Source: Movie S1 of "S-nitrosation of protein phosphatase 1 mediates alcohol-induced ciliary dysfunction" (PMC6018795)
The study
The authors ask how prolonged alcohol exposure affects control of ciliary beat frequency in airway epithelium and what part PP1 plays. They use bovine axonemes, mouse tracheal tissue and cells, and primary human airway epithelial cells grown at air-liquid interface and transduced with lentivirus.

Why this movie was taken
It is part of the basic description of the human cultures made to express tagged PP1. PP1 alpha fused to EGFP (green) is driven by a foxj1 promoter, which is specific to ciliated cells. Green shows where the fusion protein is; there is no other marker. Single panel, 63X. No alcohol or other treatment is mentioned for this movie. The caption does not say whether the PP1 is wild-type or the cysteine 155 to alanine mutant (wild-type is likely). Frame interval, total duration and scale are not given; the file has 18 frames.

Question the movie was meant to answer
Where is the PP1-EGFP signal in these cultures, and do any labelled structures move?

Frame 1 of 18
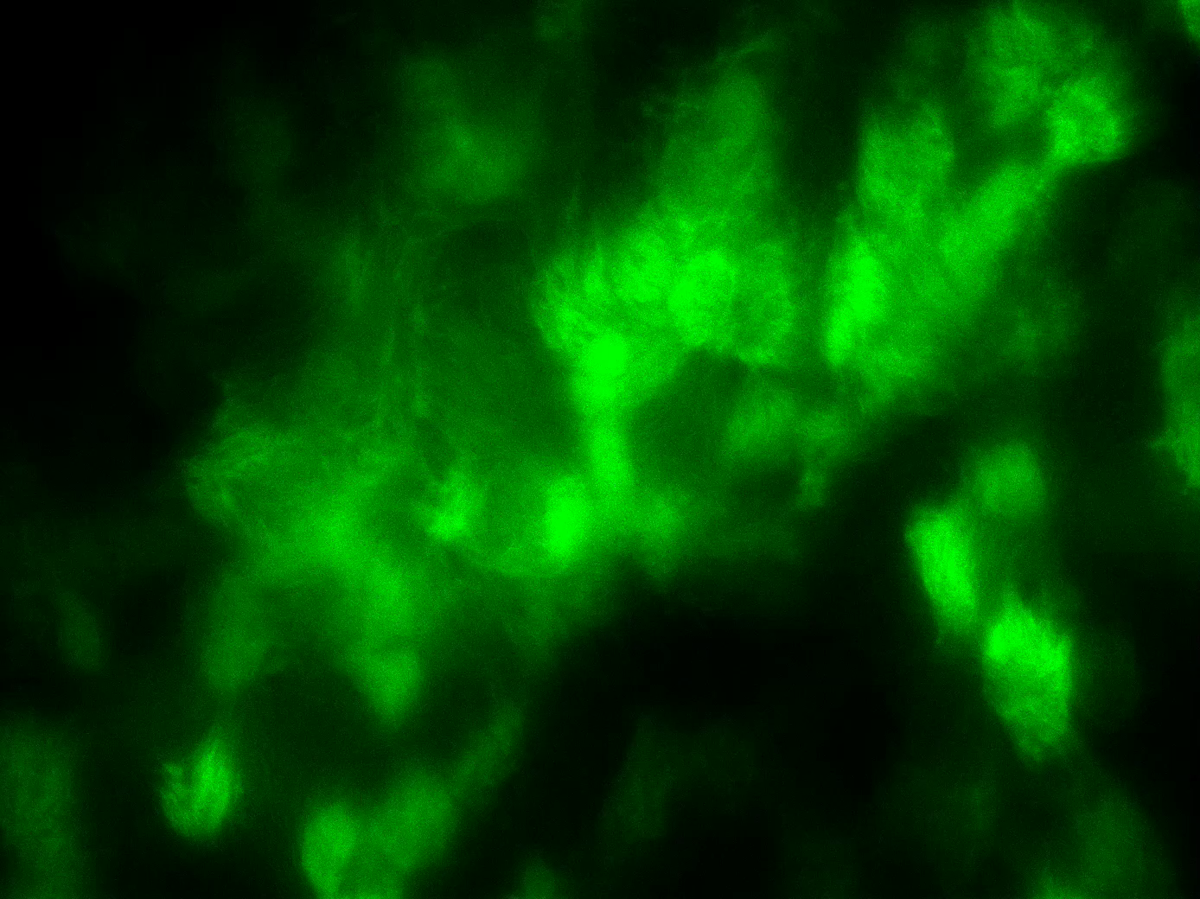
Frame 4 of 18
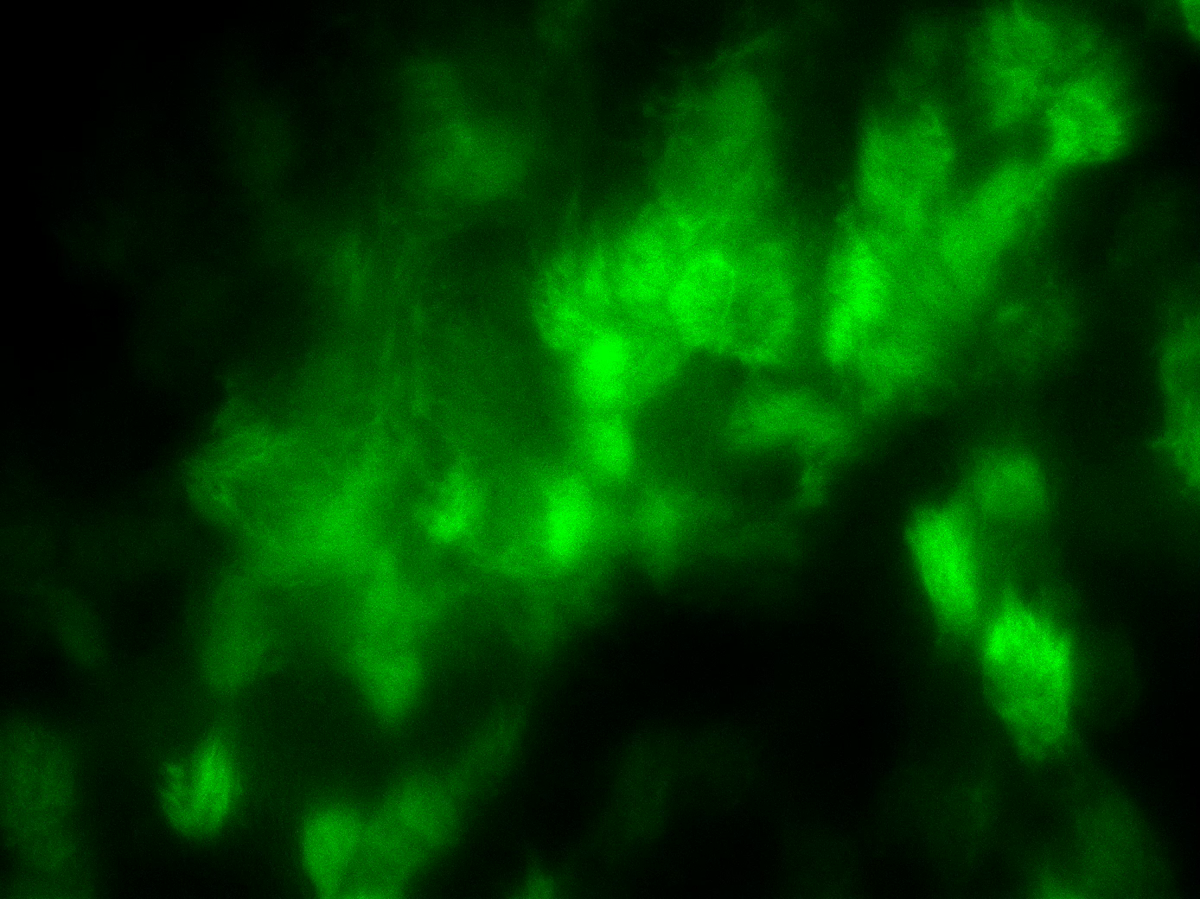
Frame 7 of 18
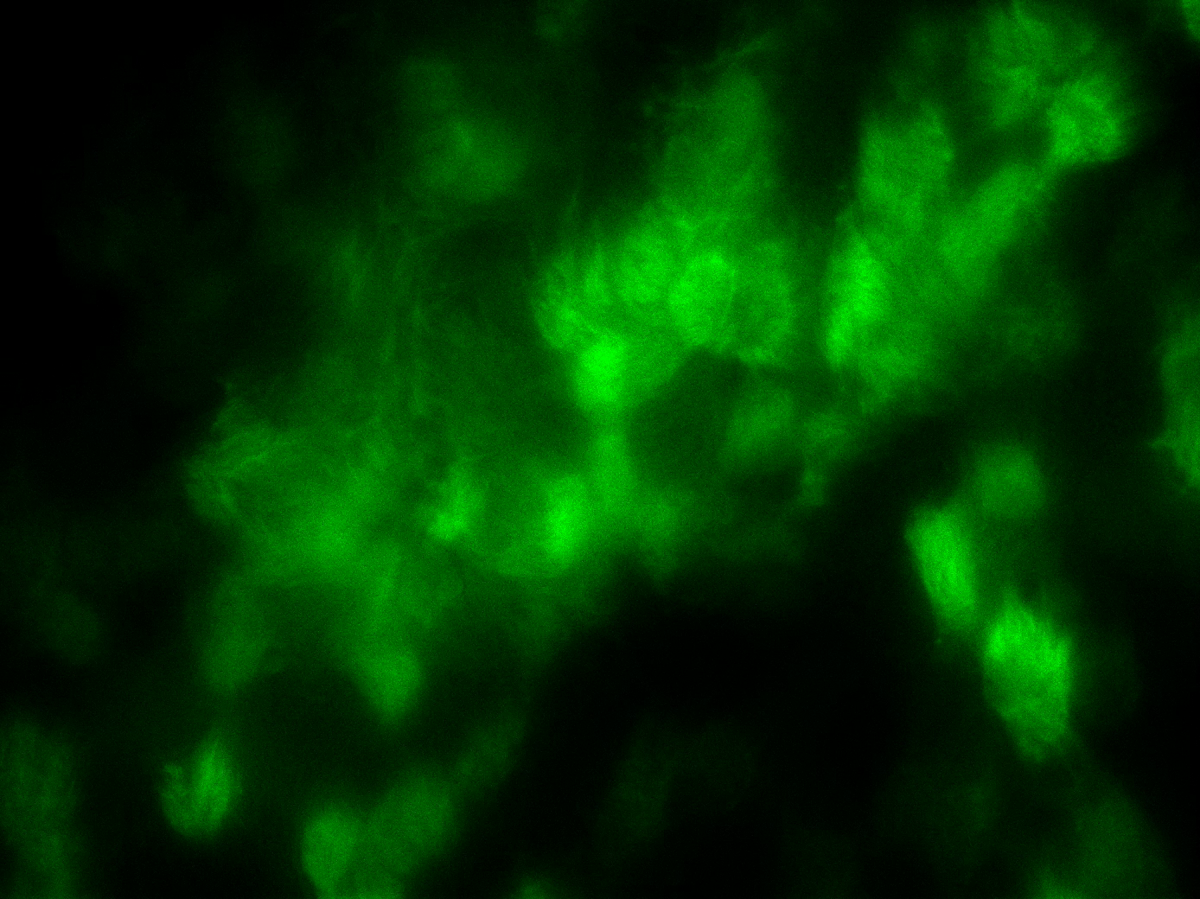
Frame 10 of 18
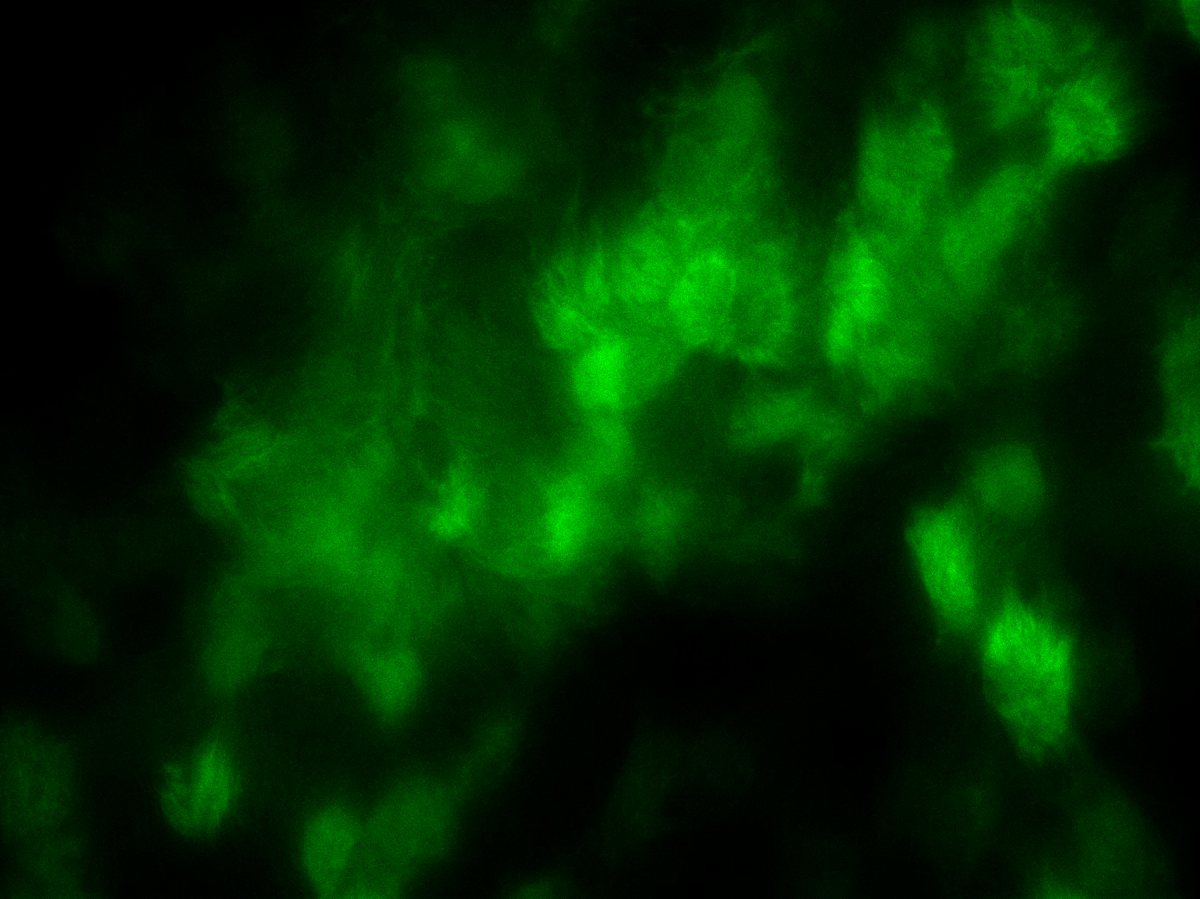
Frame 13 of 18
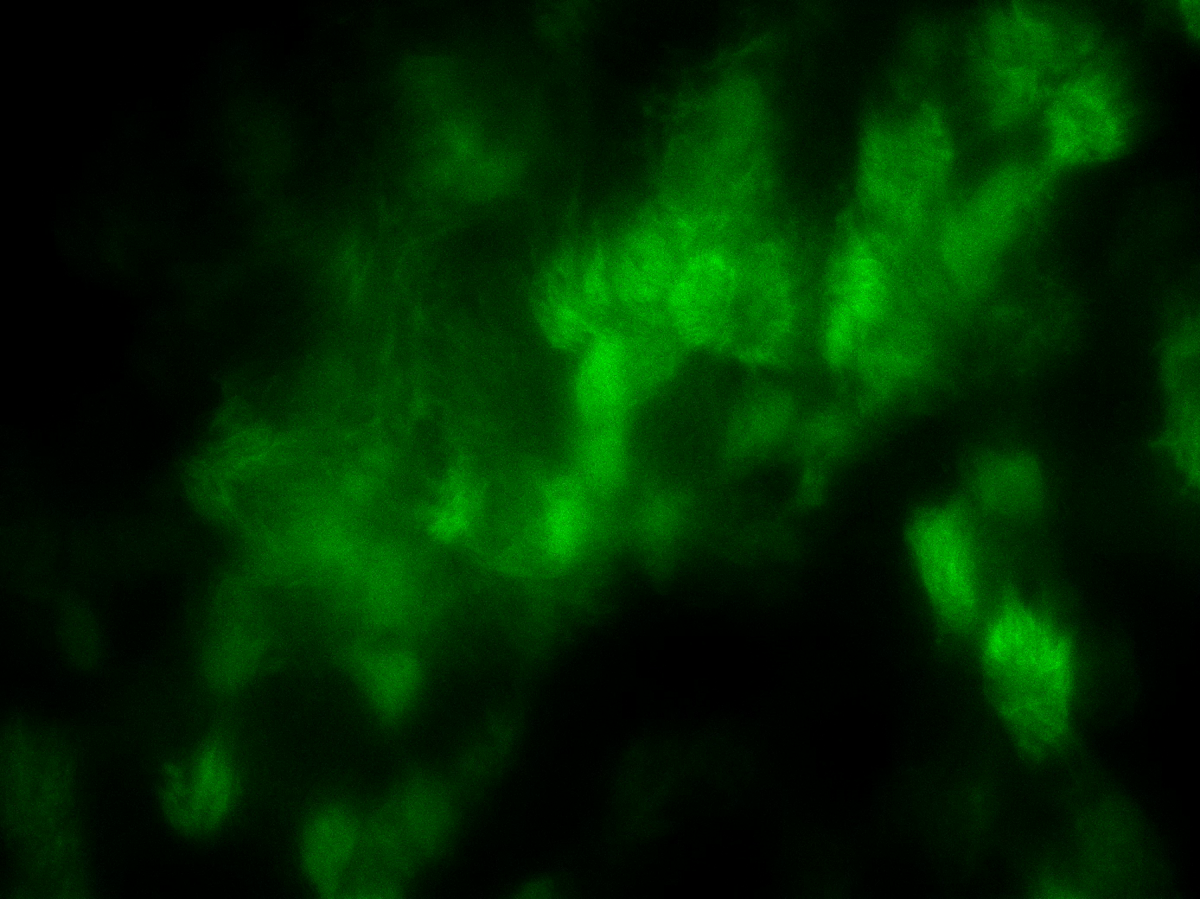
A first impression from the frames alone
Strongly labelled, well-resolved tufts stay still while blurred labelled structures beat. Frames: the parallel strands of the isolated pair stay resolved in the same places in all 18 frames, while the broad band and strip change pose. Different rhythms among the movers make phase-locked sampling an unlikely explanation for the stillness. Inference: these could be immotile, immature, damaged or trapped cilia, or shed tufts, since the pair stands apart without a clearly visible cell body. Selection also matters: still cilia look crisp and moving ones blur, so the eye links the label to immotile cilia. High PP1 dose is a possible cause, but bright structures also move, so brightness alone does not explain it.

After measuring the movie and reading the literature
Some glowing cilia tufts stand still, others beat
In one film of a human airway culture making glowing PP1, 15 of 31 glowing patches stayed still, including both tufts of an isolated pair, while 8 clearly moved; brightness did not predict which, and the cause is untested.

The decisive tests cannot be run: there is no untransduced or EGFP-only film, no frame interval and no stain to show which tufts belong to cells. What follows is one field of one movie.

Airway cilia should beat several times a second. Here human cultures carry PP1 fused to EGFP in ciliated cells, and the first reader saw that sharp tufts, above all an isolated pair, stay still while other structures move. The pixels bear this out. Both pair tufts keep their strand pattern from first to last frame (correlation 0.92), against 0.42 and 0.62 in the moving strip and bar. A half-pixel alternating shift would have been obvious. Of 31 segmented patches, 15 are still, 8 move and 8 are mixed. Patches are not cells, and some may be cell body or haze.

Several points go against a neat split. Eight patches are mixed. Of the nine sharpest, seven are still but one moves and one is mixed. Sharper patches do move less (rho -0.46), but movement itself blurs texture, so this is partly circular. In stored healthy brushings immotile cilia were nearly absent in the median, so a large still share is not simply normal.

Could sampling hide beating? The bar flips every second frame, so aliasing is real. Strip, right spot and an edge structure show other apparent rates and slip at different frames, making it unlikely that the five tufts I measured by hand are all locked, but no single tuft is cleared.

Does PP1 dose stop them? Across 31 patches brightness does not rank with motion (rho -0.07; -0.05 above haze), though still patches are slightly brighter in the median, not significantly. The paper reports unchanged baseline frequency. Frequency may leave out non-beating cells, so the idea survives weakly.

The best reading, inferred, is ordinary heterogeneity: immature, damaged, trapped or shed cilia beside active ones. A moving patch just above the pair shows beating is possible there. Whether the pair is shed is undecided. Damage before filming is open; during filming the bar does not weaken.

The text passages read, Figs. 4 to 6 and the supplement text do not mention still labelled tufts. The nearest paper opened shows static cilia in healthy nasal brushings. What is left as new is narrow: in this one culture, PP1-EGFP-labelled patches include still ones. Movie S2 cannot test it.

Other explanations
1. PP1 dose stops the cilia (about 0.08). Untested directly. Against: across 31 patches brightness does not rank with motion (rho -0.07; above local haze -0.05, p = 0.69 and 0.79). Still patches are slightly brighter in the median (104 against 84; not significant, p = 0.27), so a weak effect is not excluded. The paper says baseline CBF did not differ between groups and overexpression alone did not desensitise cilia; CBF may leave out non-beating cells (inference).
2. Sampling in step with the beat (about 0.07). For: unknown interval; the bar flips almost exactly every second frame, so aliasing is real. Against: at least three apparent rhythms and slips at different frames; the 5 tufts measured by hand would all need whole cycles per frame. Not excluded for any single tuft.
3. Damage by handling, cold or light before filming (about 0.15; overlaps the best explanation). For: half the signal bleaches. Against damage during filming only: tufts are still from frame 1 and bar motion does not fall (0.087 to 0.105-0.12).
4. Some still patches are cell body or out-of-focus label (about 0.2 as a main part of the 15; low for the 2 pair tufts, which show strands). The paper reports nuclear label.
5. Visibility bias: partly supported. Sharper patches move less (rho -0.46, p = 0.008; median texture 0.048 still, 0.035 moving). Motion itself lowers this texture measure, so the link is partly circular.

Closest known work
Nearest: PMC7545929 (opened in passages): healthy children's nasal brushings, 18.0-24.2% of edges with dyskinetic areas, illustrated by a video of static cilia. Same: static cilia without disease. Differs: brushed tissue, no transgene. Left as new: only that PP1-EGFP-labelled patches in this one culture include still ones.
PMC12193728 (opened in passages): human nasal ALI cultures, active area 17-85%. Differs: area includes unciliated surface, no label.
PMC10527713 (opened in passages): stored healthy brushings, median immotile cilia 0%; goes against a large normal still share.
PMC3487807 (opened in passages): bovine cells; lists intact-but-immotile, detachment, lysis and shedding as reasons for fewer motile points. Differs: bacterial supernatant.
PMC9988884 (opened in passages): Wnt inhibits Pp1 and raises beating; okadaic acid rescues cilia defects in Xenopus. No PP1-EGFP dose against stillness in the passages read.
PMC7468155 (opened in passages): fluorescent live imaging of human airway cilia at 125 fps; no still fraction in passages read.

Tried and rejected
'Most tufts stand still' (my first wording): withdrawn, the count is 15 of 31 still with 8 mixed.
Drift, repeated frames, saturation, bleaching as causes: rejected.
Common timing glitch: rejected, slips fall at different frames in strip and right spot, none in the bar.
Brightness-motion link: raw correlation -0.56 is shot noise; 0.10 per small patch after correction, -0.07 per segment.
Slow component in the central cluster: mostly bleach-fit and the moving band's edge; with a cubic fit its share falls from 0.42 to 0.26, and away from the band it is 0.13-0.14.
Whole-region displacement: a poor detector, it misses the bar's obvious motion (s.d. 0.08-0.12 px), so I rely on residual variance and texture correlation, which find it.
Movie S2 as control: different preparation.
Papers on PP1 overexpression stopping cilia: none seen in searches 13, 14, 27; not proof of absence.

